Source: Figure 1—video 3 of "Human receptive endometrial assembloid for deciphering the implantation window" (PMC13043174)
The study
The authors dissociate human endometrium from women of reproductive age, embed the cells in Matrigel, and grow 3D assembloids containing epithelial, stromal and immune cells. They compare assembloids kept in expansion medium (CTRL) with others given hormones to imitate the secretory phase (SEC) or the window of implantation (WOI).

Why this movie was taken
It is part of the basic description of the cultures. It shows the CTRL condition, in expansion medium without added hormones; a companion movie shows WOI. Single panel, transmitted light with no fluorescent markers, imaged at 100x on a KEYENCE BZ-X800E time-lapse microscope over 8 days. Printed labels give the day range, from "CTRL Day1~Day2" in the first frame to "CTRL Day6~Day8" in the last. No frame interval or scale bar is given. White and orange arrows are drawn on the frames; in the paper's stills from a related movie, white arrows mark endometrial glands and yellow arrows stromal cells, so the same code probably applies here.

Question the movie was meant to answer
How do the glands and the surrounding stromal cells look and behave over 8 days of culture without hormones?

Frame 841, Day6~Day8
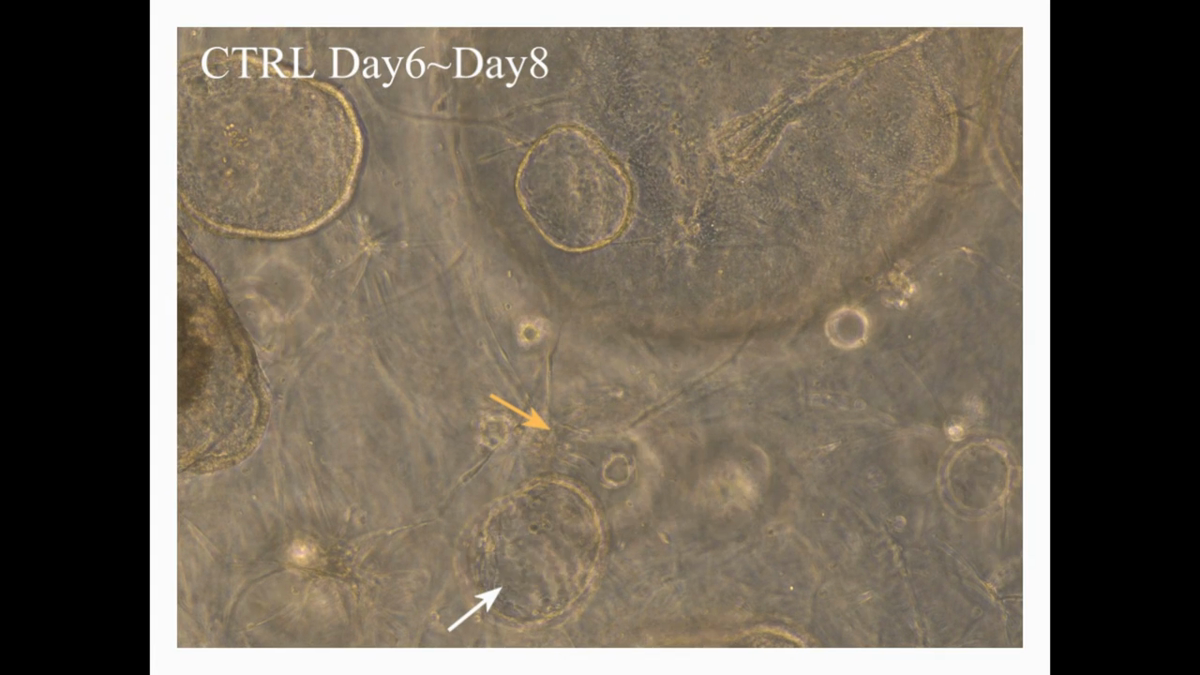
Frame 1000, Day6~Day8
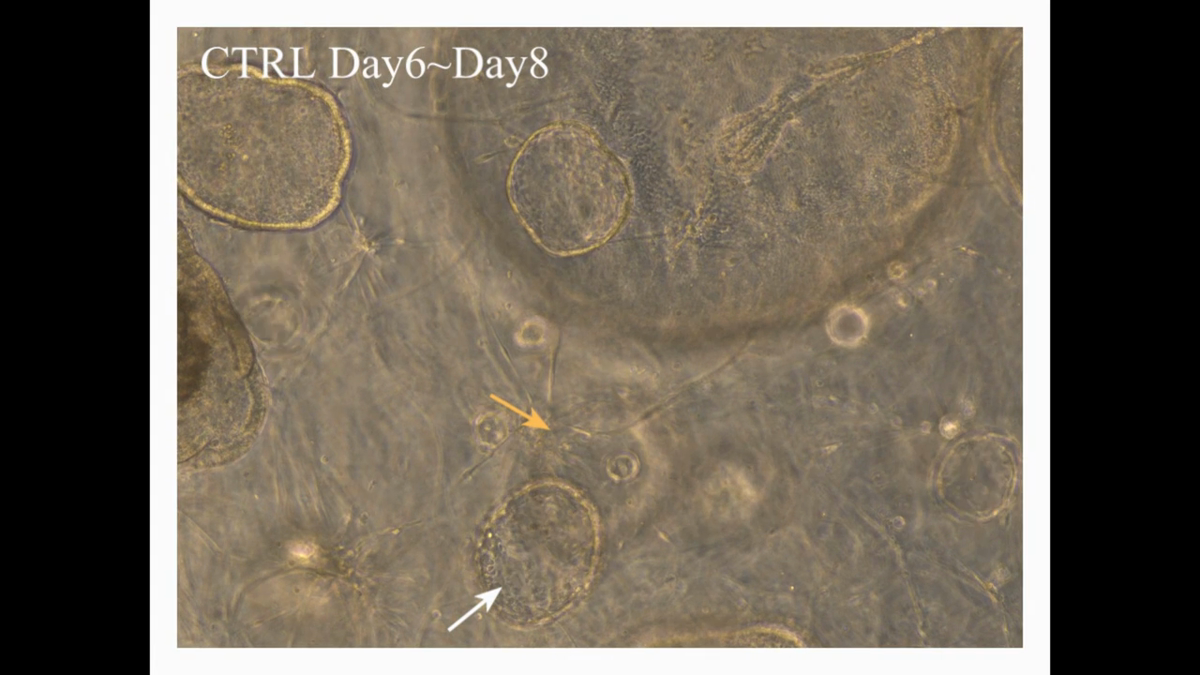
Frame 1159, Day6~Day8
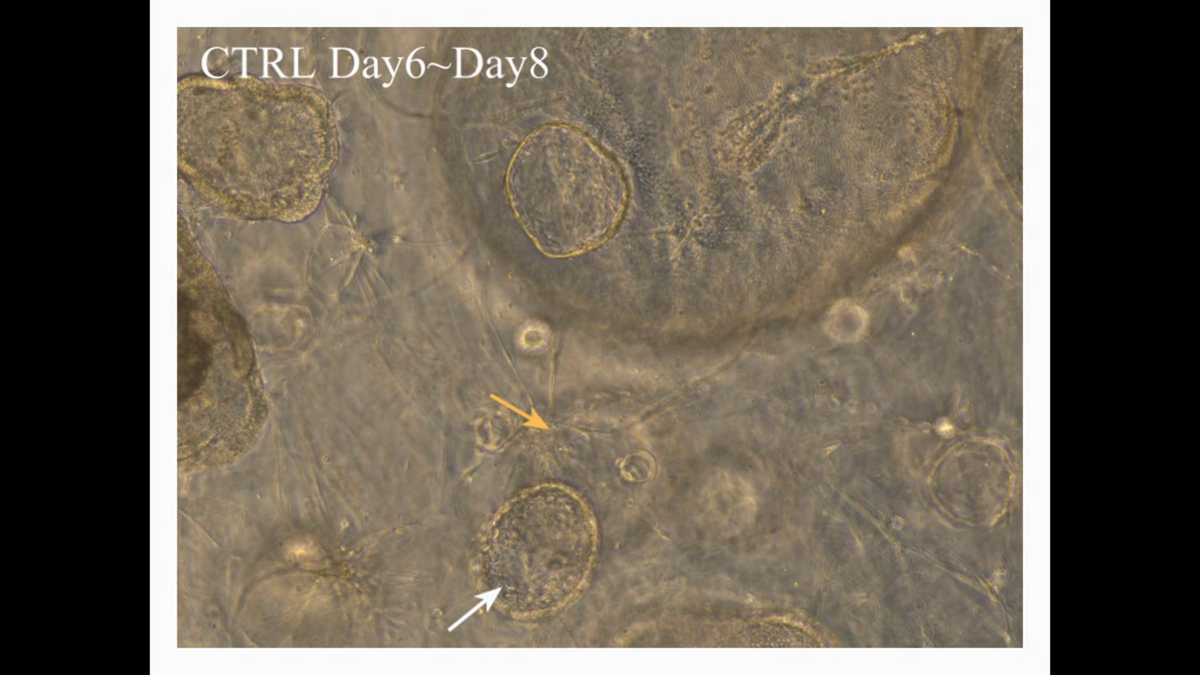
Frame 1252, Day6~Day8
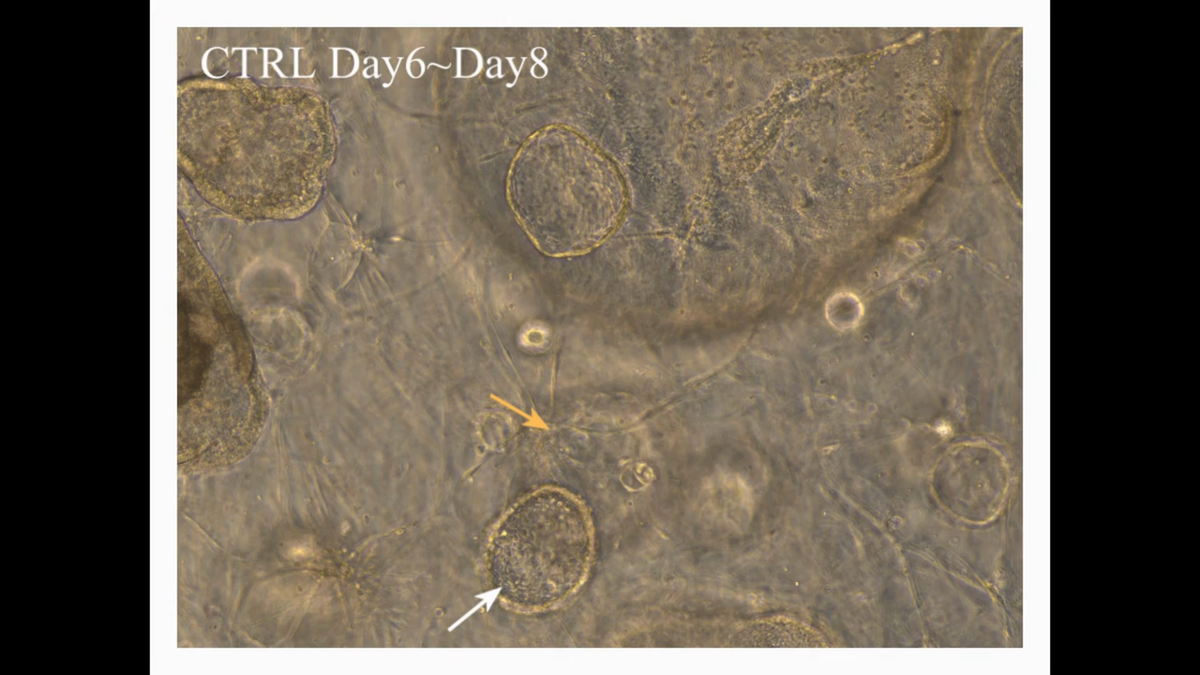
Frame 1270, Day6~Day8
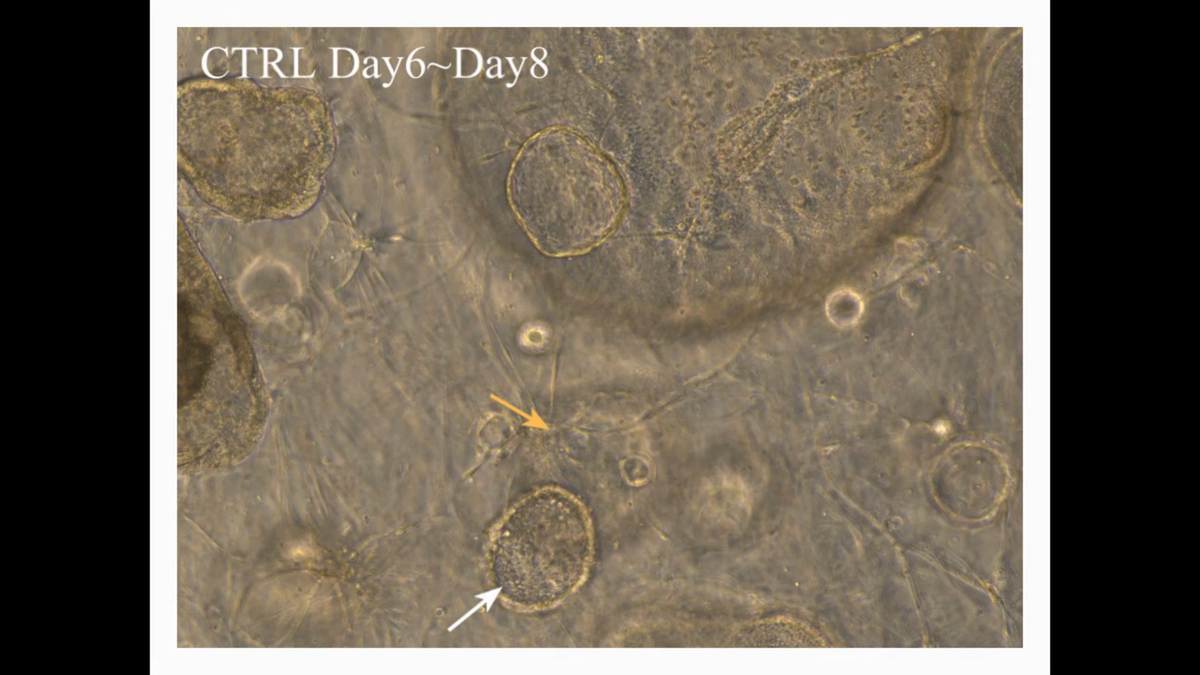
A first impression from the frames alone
One gland deflates, thickens and scallops while a close neighbour keeps its size. Seen: the gland is smooth and convex to about frame 907, gains a dent by about 943-979, and becomes a smaller, lobed, granular structure by about 1124, then stabilises. The gland overlapping the big cyst remains round and taut in the same medium. Inference: this favours a gland-specific cause such as barrier leak, reversal of fluid transport, actomyosin contraction or local cell death, over a culture-wide medium or osmotic change. It stops at a stable lobed form, so it might be a change of state and not simple collapse. Lobed or folded glands are often associated with hormone-driven secretory change, yet no hormone was added here.

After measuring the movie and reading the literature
Some uterine glands in culture slowly deflate
In a hormone-free culture of human womb lining, 2 of 5 glands followed over the last three days shrank at different times, one of them becoming thick-walled and slightly dented, while another swelled; why they shrank was not tested.

No test of cause exists here: there is no luminal tracer, z-stack, death reporter or contractility block, so what follows is shape change plus inference.

The event is real. In the last segment of the untreated movie the upper-left gland is smooth until about frame 900, dents by about 940-1000, and by 1120 is a smaller body with a broad granular wall. Its visible area falls to 0.71 at 1120 and 0.67 at 1267 of the frame-880 value. It is cropped by the frame edge, so total volume is unknown. The scalloping is mild (solidity at least 0.98). The stroma beside it shifts about 8 pixels, which explains part of the right-edge retreat, but top and bottom edges also close in.

The contrast with one steady neighbour is incomplete. Of 5 glands followed, 2 shrink, 1 inflates and 2 look unchanged by eye. The supposed steady gland inflates from 9.1k to 11.6k pixels, then ends about 5% below peak; the white-arrow gland shrinks 26-29%, mainly after 1100, and contains round bodies. The glands are out of phase, which argues against a uniform osmotic shock, but a late shared stress on unequal glands remains possible.

In the WOI movie, 2 glands chosen because they shrink add to this. One shrinks and darkens, with a noisy trace. The other shrinks, enlarges about fivefold, then shrinks again. So deflation was not terminal in 1 of the 4 shrinking glands examined; neither shrinking CTRL gland refilled in the time left. In the 72-hour movie 0 of 2 arrowed glands shrink. These counts say nothing about hormone effect.

Net fluid loss with wall recoil is the best reading (about 70%). The course, about 30 source images and perhaps 30 hours, is slower than the 30-minute to 2-hour cycles in pancreas organoids, though a short faster phase near 1060-1075 is not excluded. Degeneration may be the cause: the gland darkens late, and the authors treat dense condensation as apoptosis. Graininess rises in the inflating gland and background too, so it is weak evidence. A hormone-like change of state has no support: no hormone in the medium, no marker.

The source caption says the glands enlarged; its area plot pools wells, with a dip near 120 h in every regimen. Nearest opened papers are PMC7903752 and PMC12807866. What remains new is a small endometrial instance of known organoid behaviour.

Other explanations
1. Degeneration/cell death, possibly causing the fluid loss (about 35%, overlapping). For: late culture; granularity and late darkening of A; round bodies in B; the authors read condensation with raised gray value as apoptosis. Against: Q refills, 1 gland in another condition; one static CTRL section shows little cleaved caspase-3, not this gland or time. Not settled.
2. Culture-wide osmotic or medium change as sole cause (about 10%). Against: C inflates while A shrinks; B lags A. For: 2 of 5 shrink in the same segment, C ends 5% below peak, and the source's pooled area dips near 120 h in all regimens. A shared late trigger with unequal resistance is not excluded.
3. Focus/z shift or lateral movement (under 5% as the whole cause). Against: wall remains sharp and edges close in from top, bottom and right. For: the patch beside A moves about 8 px. No z-stack exists.
4. Actomyosin contraction or stromal pulling (about 15%). For: stromal processes touch A near the dent and the stellate patch shifts. No force or marker data.
5. Hormone-like secretory change of state (about 3%): no hormone in ExM, no marker, shallow lobing.

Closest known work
Nearest: PMC7903752 (opened in passages): pancreas and cholangiocarcinoma organoids show unsynchronised size oscillations, and overall shrinkage as degeneration after about 100 h without medium exchange. Same: neighbours lose volume out of phase. Differs: oscillations last 30 min-2 h; other tissue; no stroma.
PMC12807866 (opened in passages): raised permeability makes spherical pancreatic organoids collapse, about half turning branched. Same: sphere to smaller non-spherical form. Differs: induced; other tissue. It cites Tallapragada 2021 on inflation-collapse in intestinal organoids (reference only, not opened).
PMC12955949 (opened in passages): endometrial assembloids with tubular glands; no deflation in the passages read.
PMC11999871 (abstract only): lumen volume and intestinal organoid shape.
Left as new: only that slow deflation is seen in human endometrial glands with stroma, in few glands and with no tested cause.

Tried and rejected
First automatic contour of A followed a stromal process; re-centred, then replaced by hand outlines, drawn once, unblinded, at six frames. The automatic 50% loss was rejected as inflated. Trace of the right-edge small gland was off target and not used. Q frames 1-46 rejected. Texture rise rejected as a sign specific to deflation, since C and the background rise too. Gland A is not visible in days 3-5. Earlier wording that the WOI movie 'settles' the hormone question was withdrawn.

